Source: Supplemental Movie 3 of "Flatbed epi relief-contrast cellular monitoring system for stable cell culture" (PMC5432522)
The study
The authors built a flat microscope (eRC-CMS) that sits inside a CO2 incubator and images living cultures automatically. LEDs on the same side as the objective light the cells obliquely by reflection from the plate lid. They test it on several cell types and culture formats.

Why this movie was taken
It is one of three movies, each of a different pancreatic cell line seeded on the same kind of chip. This one shows PANC-1, a human pancreatic adenocarcinoma line, as the opening title card states. The chip is oxygen-permeable PDMS with 100 round-bottom microwells, 500 µm in diameter and 600 µm centre to centre, treated with Pluronic F-127 so that cells do not attach. It received 2.5 × 10^5 cells, and monitoring began immediately after seeding. The view is a single grey-scale panel of several neighbouring wells, with no fluorescent marker. A clock in hours is printed at top right and reads 96 h at the end. The frame interval is not stated for this movie, and no scale bar is visible in the frames supplied.

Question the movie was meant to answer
How do PANC-1 cells arrange themselves in the microwells over time, and do the size, shape and compactness of any groupings change?

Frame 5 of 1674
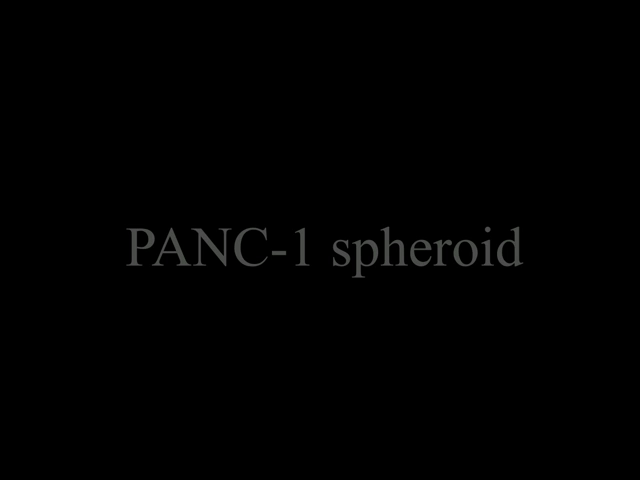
PANC-1 cells come from a human pancreatic ductal adenocarcinoma and normally grow attached, pulling on the substrate through integrins. Here Pluronic F-127 denies them that foothold, so cells settling into each round-bottom well should roll toward the lowest point and have mainly one another to hold. Shared evenly, 2.5 × 10^5 cells over 100 wells would be at most about 2,500 per well.

In other spheroid cultures, assembly starts with loose contacts, helped by integrins bridging through secreted matrix, then cadherin junctions strengthen and actomyosin contraction draws the aggregate into a compact, rounded mass. PANC-1 has partly mesenchymal traits, including vimentin alongside variable E-cadherin, so how tightly and quickly it compacts is a real question. Proliferation would enlarge a spheroid while contraction shrinks it, so outline size alone cannot separate the two. The oxygen-permeable PDMS should ease the oxygen shortage that dense clusters create for themselves.

The experiment follows this contest between cohesion, contraction and growth for 96 h, without labels, using relief contrast from oblique light.

The cells' state cannot yet be judged: this frame holds only the title "PANC-1 spheroid", which names the expected structure but is no evidence that one has formed. Since monitoring began right after seeding, the first images will probably show dispersed or freshly settled cells.

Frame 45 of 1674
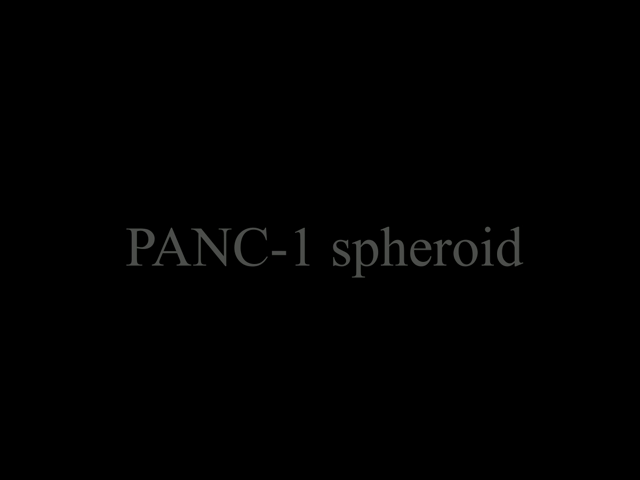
The PANC-1 cells are still out of view: only the title card has faded in and out, so this interval says nothing about settling, contact or compaction, and no culture time can be assigned to it.

When the wells appear, the first useful evidence will be how the cells are spread within each one. Loose cells covering the round floor, with individual outlines still readable in relief, would mean that gravity has gathered them but adhesion has not yet bound them. A shared, smooth edge pulling away from the well wall would suggest that cell–cell junctions are carrying actomyosin tension across the group. Differences between neighbouring wells at the start would probably reflect uneven seeding, so each aggregate is best compared with its own earlier size.

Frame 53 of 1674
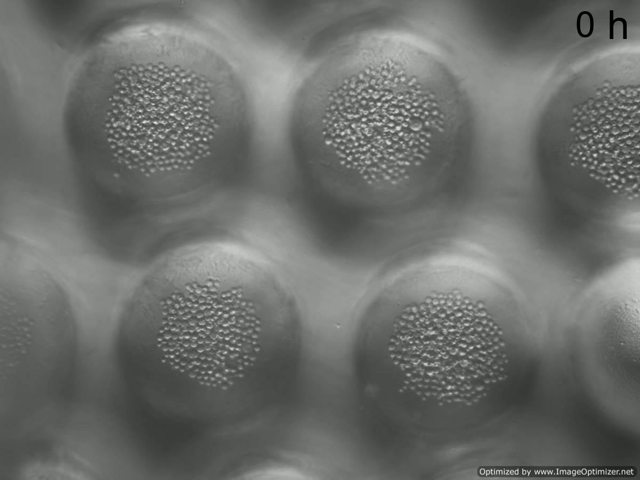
PANC-1 cells have already been gathered by gravity but not yet bound into a tissue: at 0 h each well in full view holds a loose, roughly circular bed of separate round cells at its bottom, with a ragged edge and bare sloping wall around it. Their round shape fits cells freshly detached from culture, with relaxed cortical tension evenly distributed and no spreading on the Pluronic-treated surface. The distinct outlines argue against mature junctions, although weak contacts could already exist. The crowded, uneven centres probably contain more than one layer.

Using the 600 µm well spacing as a scale, these beds span about 300 µm. Only a few hundred cells are visible per well, so the earlier maximum of 2,500 probably far exceeds the actual load, even allowing for hidden cells. Bed size differs modestly between wells, consistent with uneven seeding. This clustering reflects settling, so contraction must be judged from here onward.

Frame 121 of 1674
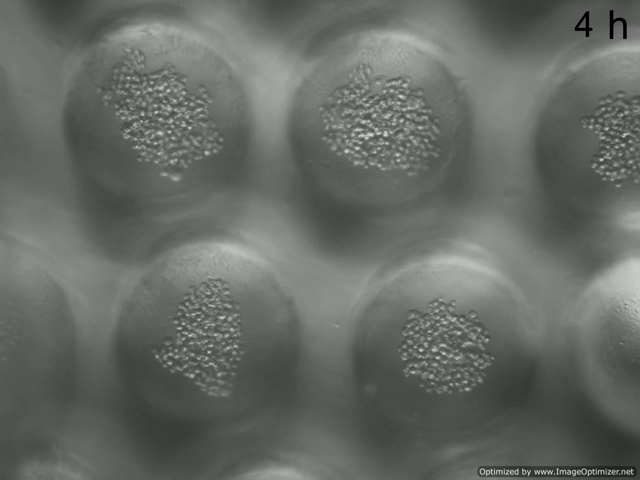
The PANC-1 cells have begun to cohere: over 4 h, loose beds have become linked sheets that draw inward, though not evenly. The clearest case is the lower well whose bed stayed round: it shrank steadily from roughly 310 to 250 µm across, losing about a third of its footprint. Early adhesions, probably integrin–matrix bridges and nascent cadherin contacts, could let cortical actomyosin pull neighbours together. Cells piling into more layers would also shrink the outline, and cell loss cannot be excluded.

The neighbouring lower bed narrowed by 2 h, then gained a flap of cells within about ten minutes, shortly before 3 h, while the bed beneath kept its outline. Patches appeared as abruptly at the margins of both upper beds. These jumps are too fast for division; clumps sliding down late from the slope or rim are likeliest, so some wells probably still gained cells after 0 h.

Lobes and concave edges persist on the sloping floor, where unbound cells should roll down, which supports cohesion. Individual outlines remain readable, so tissue-like surface tension has not yet rounded these groups.

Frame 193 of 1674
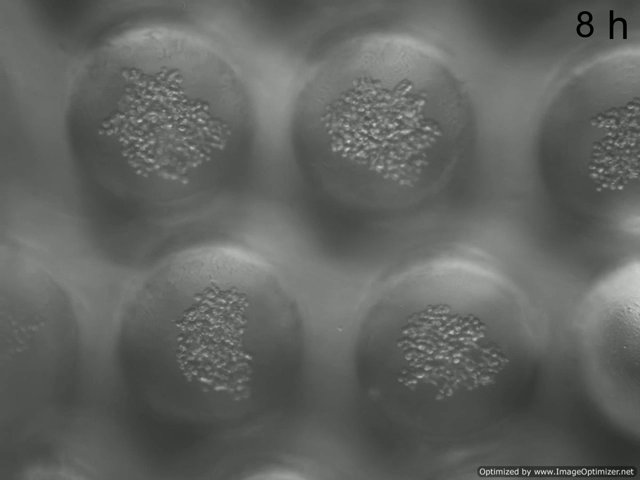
The PANC-1 groups are rearranging as linked sheets rather than shrinking further. In the lower bed with the side flap, the flap is drawn in until only a spur remains, and by 8 h it has merged into an oblong mass with a newly indented opposite edge. The upper left bed likewise loses its long arm but gains several short lobes.

The neighbouring round bed changes shape without regaining its size: it stays near 250 µm across at first, then spreads to roughly 285 µm along one axis as a notch and a pointed lobe form, mostly in the last hour or two. Its footprint meanwhile stays about 30% below its value at seeding. The earlier gathering was therefore held, which fits early contraction or piling into layers, while the outline became easier to deform.

Uneven actomyosin pull through patchy junctions could explain this, gathering some cells while opening gaps elsewhere; cells shifting between layers could contribute. Cell borders look less bead-like, perhaps from closer contact, though image contrast is also falling on the bare well wall. Cohesion exists, but not enough surface tension to round the groups.

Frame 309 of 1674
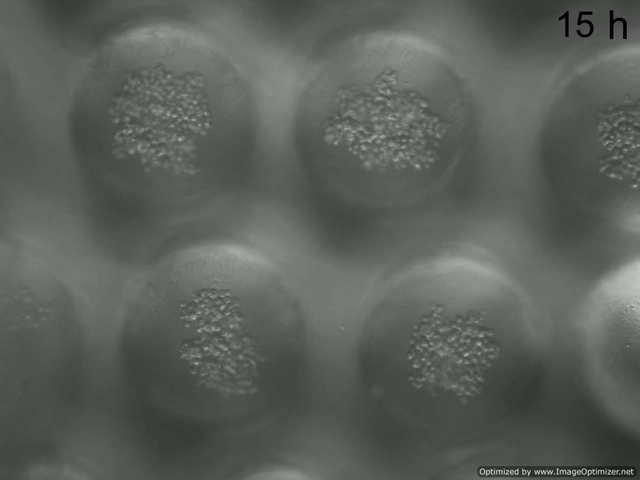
The PANC-1 groups behave as cohesive but easily deformed sheets, pulling in some edges while new lobes and notches open elsewhere. The upper left bed gathers most clearly: its side lobes persist until about 12 h and are drawn in by 13 h, leaving it narrowed from about 350 to 280 µm. The lower right bed loses its pointed lobe within an hour and narrows to about 225 µm by 13–14 h, then widens to about 250 µm by 15 h, so its spread at 8 h was a passing fluctuation.

The other two resist rounding. The upper right bed withdraws its lower corner but keeps a protruding lobe, and the lower left mass stays oblong and develops a waist.

Wells change at different times, which argues against a shared disturbance. Probably, local actomyosin pulls cells together while weak junctions yield and re-form; sheet folding may contribute. Cells remain individually readable, without a smooth common surface, so compaction is still partial.

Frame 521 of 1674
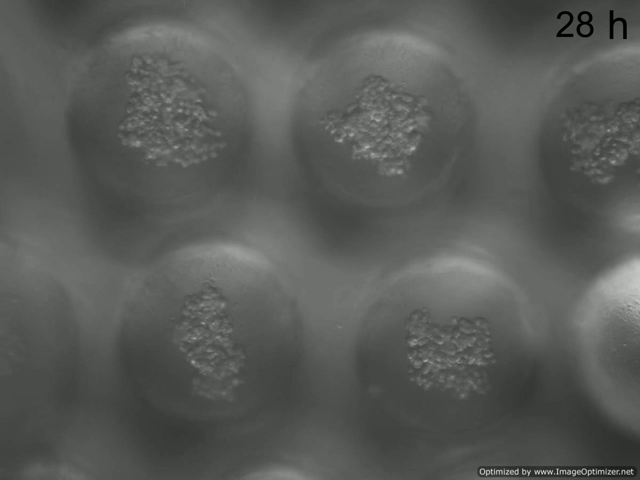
The PANC-1 aggregates keep remodelling, and two of them also gather: the upper right and lower left footprints fall by about a tenth to a sixth over these 13 h, while the other two change little. In the upper right bed, the protruding lobe thins to a stalk by 19 h and is absorbed by 22 h, leaving a fairly round mass, but new lobes are out again by 24–28 h. The lower right bed rounds briefly near 16 h, then its notch reopens, leaving a squarish sheet still roughly 240 µm across.

The lower left mass loses its waist by 24 h instead of splitting, and narrows to a spindle about 190 by 330 µm, suggesting that its junctions hold under tension. In the partly visible well at the edge of view, the sheet's margin jumps about 70 µm outward within some twenty minutes near 17.5 h. That is far too fast for growth, so a linked sheet probably unfolded or slid as one piece.

Actomyosin pull probably still exceeds what patchy junctions can hold evenly, although motility or folding could contribute. Cells blend into a coarser texture, but bare well wall has lost about half its contrast too since 0 h, so tighter contact is not shown by this alone.

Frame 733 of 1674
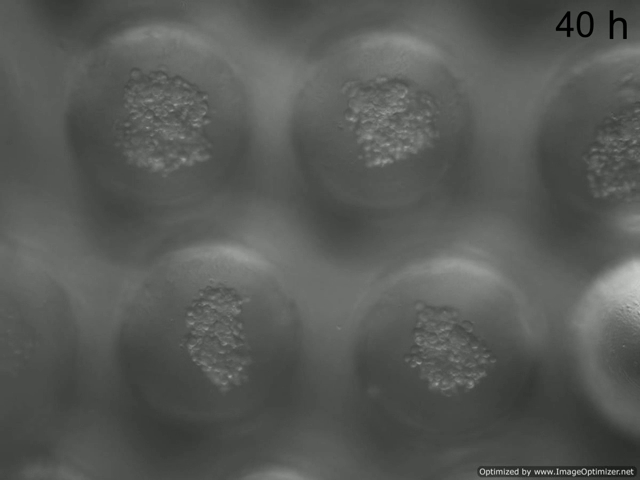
The PANC-1 aggregates are shifting toward fewer, broader lobes, as if cell contacts now spread tension more evenly, though they still do not round up into spheroids. In the upper right bed, lobes give it a diamond outline until about 34 h, then the side lobes draw in by 36–38 h, taking it from roughly 290 to 255 µm across. The upper left bed loses its projecting upper arm more gradually.

The lower right sheet's notch deepens at 30 h, then is replaced by a projecting lobe at 32 h. Such a quick change suggests the sheet folded or swung as a linked unit. That lobe is mostly drawn in by 36–38 h, leaving a blunt corner. The lower left spindle shortens slightly but stays elongated, so tension has not overcome its shape.

Under these reversals the footprints have kept falling and are now levelling off, at about 15% below seeding in the upper left and 30–40% below in the other three. Actomyosin contraction across strengthening junctions could explain that lasting gathering; layering or cell loss could also shrink outlines. Cells remain readable and edges bumpy, so it is gathering without rounding.

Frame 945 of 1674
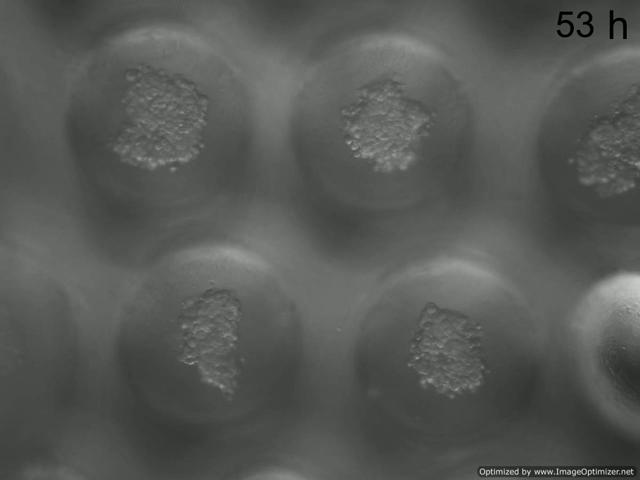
The PANC-1 aggregates keep reshaping as deformable sheets while their footprints barely change, so the previous note's hint that tension was spreading more evenly is not supported. In the upper right bed, the cells form a fan by 42 h and a blocky mass by 45–47 h. A side notch then opens at 49 h and nearly sets off a lower lobe by 51 h, but it mostly closes by 53 h. Recovery without splitting suggests that junctions hold the group together while yielding locally to actomyosin pull; folding could contribute.

The lower right sheet turns conical by 45 h, then its base draws in, narrowing it from about 235 to 215 µm with little change in length. Its cells interlock more closely and one flank straightens, suggesting local tightening. By contrast, the upper left bed pushes out a low corner by 45 h that it still holds at 53 h, and the lower left spindle develops a tapered tail.

No bed rounds into a spheroid. The smooth dome at the edge of view is probably trapped gas, not compacted tissue.

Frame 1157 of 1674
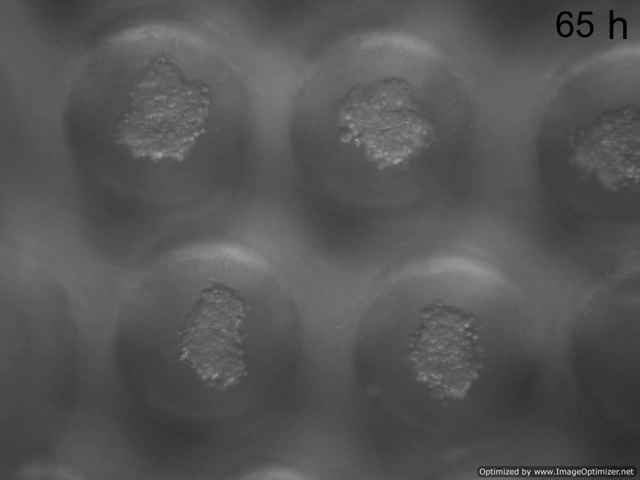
The PANC-1 aggregates keep reshaping, but the two lower ones are smoothing out, as if contacts between their cells now hold a shape for longer. In the lower left spindle, the tapered tail is drawn in mainly by 57–59 h and its cells fill a broader lower end, leaving a blunt column about 300 µm long. The lower right sheet loses its squared corners by 57 h and then stays nearly oval, about 195 by 270 µm. Actomyosin pull through stronger junctions probably explains this, though restacking or cell loss could also narrow the outline.

The upper beds resist that trend. The left one raises a peak by 59 h that persists, while the right one passes from star to block by 59 h, then opens a side notch and broadens. Such reversals suggest junctions that still yield.

Cells remain readable and edges bumpy, so these are not compact spheroids. The dome's shrinkage and disappearance by 57 h support the gas interpretation.

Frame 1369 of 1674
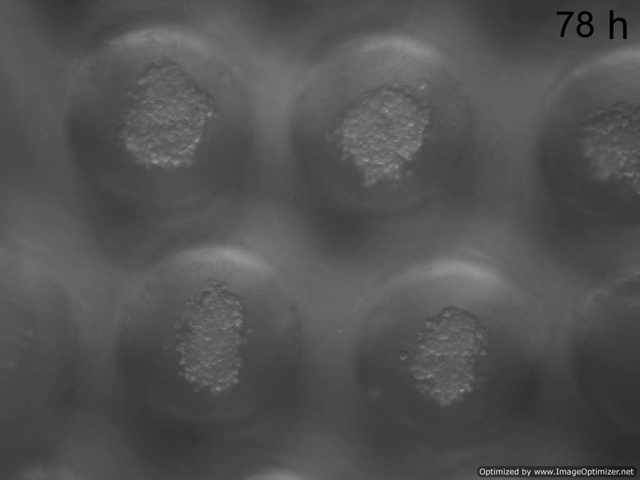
The PANC-1 aggregates begin to spread again: all four footprints enlarge between 65 and 78 h, by about a fifth in the upper right, a tenth in the lower left and less in the other two, reversing the earlier gathering. The upper right bed gains much of this within 3 h as it closes its side notch by 68 h and opens into a flat-topped sheet, so unfolding or flattening must contribute there. The lower left column stays about 300 µm long but widens steadily, which is slow enough for proliferation. In other cultures, PANC-1 spheres stain for the proliferation marker Ki-67 throughout (PMC6659675), but here no marker separates growth from loosening or flattening.

Shapes still change. The upper left keeps its peak until about 74–76 h, then blunts it into a rough oval about 290 µm long. The upper right margin curves smoothly between 74 and 76 h, while a ragged lower lobe remains and a cleft opens by 78 h. Actomyosin tension is probably shared across parts of the margin, while weaker junctions give way elsewhere. The lower right stays close to oval, apart from a passing bulge near 68 h.

Round cells project from several margins, perhaps weakly attached, dividing or dying.

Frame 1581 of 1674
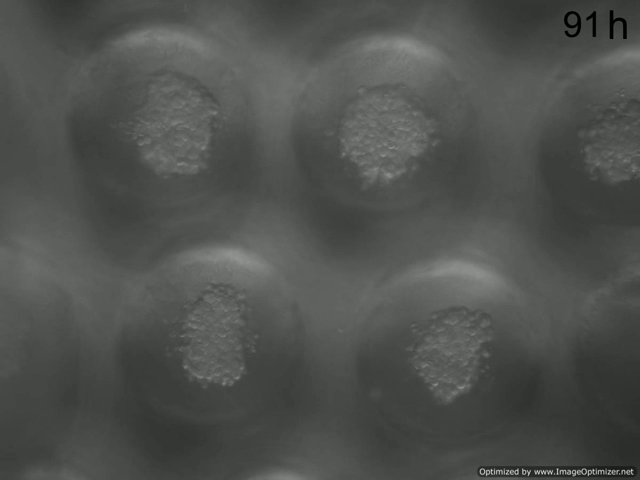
The PANC-1 aggregates slow their spreading while loosely attached cells gather at several margins, so core and rim seem to differ in cohesion. In the upper left, the cells form a fairly straight flank by 82 h and the body narrows to roughly 230 µm. Its interior blends into a smoother mosaic, probably because cells press together over broader contacts. The bare well wall keeps its contrast, so a general loss of focus is unlikely, though a thicker aggregate could rise out of the focal plane. By 88–91 h, however, a fringe of round cells projects from its opposite flank.

The upper right bed stays broadly round with a tapering lower tail until about 86 h, then takes most of that tail in by 91 h, its lower cleft still incomplete. The lower left column shortens to about 275 µm as round cells gather beside it, and the lower right oval tilts, then becomes a wedge.

Actomyosin pull probably tightens the cores, while weak junctions, mitotic rounding or death could explain the loose cells; without labels these cannot be separated. Compaction remains partial. The larger outlines reached by 78 h are broadly kept, with changes of only about 5% since, so any further growth would have to be offset or hidden in depth.

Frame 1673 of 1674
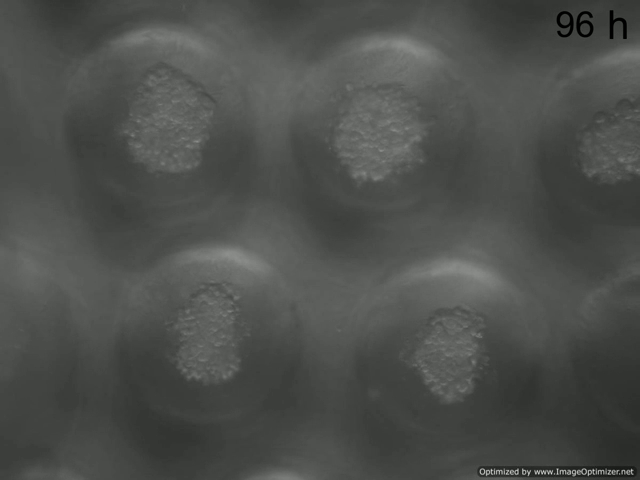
The PANC-1 aggregates end the 96 h still cohesive and still remodelling, without having become compact spheroids. In the upper left, the body takes up most of its fringe of round cells by 93 h, regains a peak, then develops a small notch low on one flank. The upper right mass nearly closes its lower cleft by 92 h and stays broadly round. The lower left column narrows at a waist by 95–96 h, while the lower right wedge draws in its sides into a blunt diamond.

The fringe's return weakens my earlier contrast between a firm core and a steadily accumulating loose rim: many of those cells probably kept contacts and were pulled back, rather than dying and shedding.

Outlines are about 185–295 µm across, against roughly 300 µm beds at seeding. They remain smaller than at seeding, yet larger than the minimum reached in mid-culture, most clearly in the upper right and lower left. Cohesion has clearly won over dispersal, but junctions probably yield too readily for actomyosin tension to round the groups. The late enlargement could be growth, flattening or loosening; hidden layers were not measured, so these remain unresolved.

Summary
PANC-1 cells, denied a foothold by Pluronic, were gathered by gravity and then held by one another. At 0 h each well held a loose bed of separate round cells, about 300 µm across. By 4 h the beds behaved as linked sheets, and one had lost about a third of its footprint, which it never regained. Some wells gained clumps of cells abruptly in the first 3 h.

The footprints then followed three phases beneath constant reshaping. Until about 36–40 h they fell, by about 15% in one well and 30–40% in three. From 40 to about 57 h they held roughly level; one sheet almost set off a lobe at 51 h, then recovered. After about 65 h all four spread again, mostly by 78 h, by about 5–10% in the two least affected and 20–30% or more in the upper right. Fringe cells projecting at 88–91 h were mostly taken back by 93 h. At 96 h the aggregates were 185–295 µm across, blended inside but irregular.

Probably, actomyosin tension pulls through integrin and cadherin contacts that hold the group together but yield locally. No marker tests this, and folding or restacking could contribute.

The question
Answered for size and shape, partly for compactness. The cells form one cohesive, irregular aggregate in each fully visible well, rather than a compact, smooth spheroid. Loose beds (frame 53, 0 h) become linked sheets (frame 121, 4 h), angular or spindle-shaped masses (frame 521, 28 h), smaller lobed bodies (frame 733, 40 h), and blended bodies that spread again (frames 1369 and 1673, 78 and 96 h). Much of the early texture change is shared by the bare well wall; the later blending is not, so it probably reflects closer contact or a thicker aggregate. Volume, layering and cell number are not answered, because the view is from one side only, and four complete wells cannot represent all 100.

The paper's companion movies show what compaction looks like on this kind of chip: MIN6 beds lose half or more of their footprint and most round into smooth-edged spheroids by about 28 h, whereas MIN6-m9 stays irregular, like PANC-1. In other work PANC-1 spheres are grape-like, with low E-cadherin, few adherens junctions and no desmosomes (PMC6659675), and aggregates in concave PDMS wells became spherical by day 5 but kept a rough surface (PMC3769301).

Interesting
1. Aggregates reshape within hours, often differently in neighbouring wells, while the footprint falls much more slowly. This could mean contraction exceeds local junction strength. The reshaping is clear; the cause is a guess. Low-dose blebbistatin or E-cadherin blockade, with labelled cadherin and myosin, would test it; nuclear tracking would separate folding from neighbour exchange.

2. The lower left aggregate rounds only slowly: its length is nearly twice its width at 36–57 h and still about 1.5 times at 96 h, although a fluid-like tissue under surface tension should round up. Its cells may be nearly jammed, or matrix may hold the shape. The slowness is clear, but in one well. Fusion assays, micropipette aspiration and matrix staining would help.

3. Outlines shrink, pause, then enlarge after about 65 h. The order resembles the aggregation, compaction and growth phases described in other spheroids (PMC6361217), and PANC-1 spheres elsewhere are diffusely Ki-67 positive (PMC6659675). Flattening or loosening could also explain it, and one well spread too quickly for growth alone. I am confident about the outlines and unsure about cell number. Light-sheet nuclear counts with EdU and a caspase reporter would separate these.

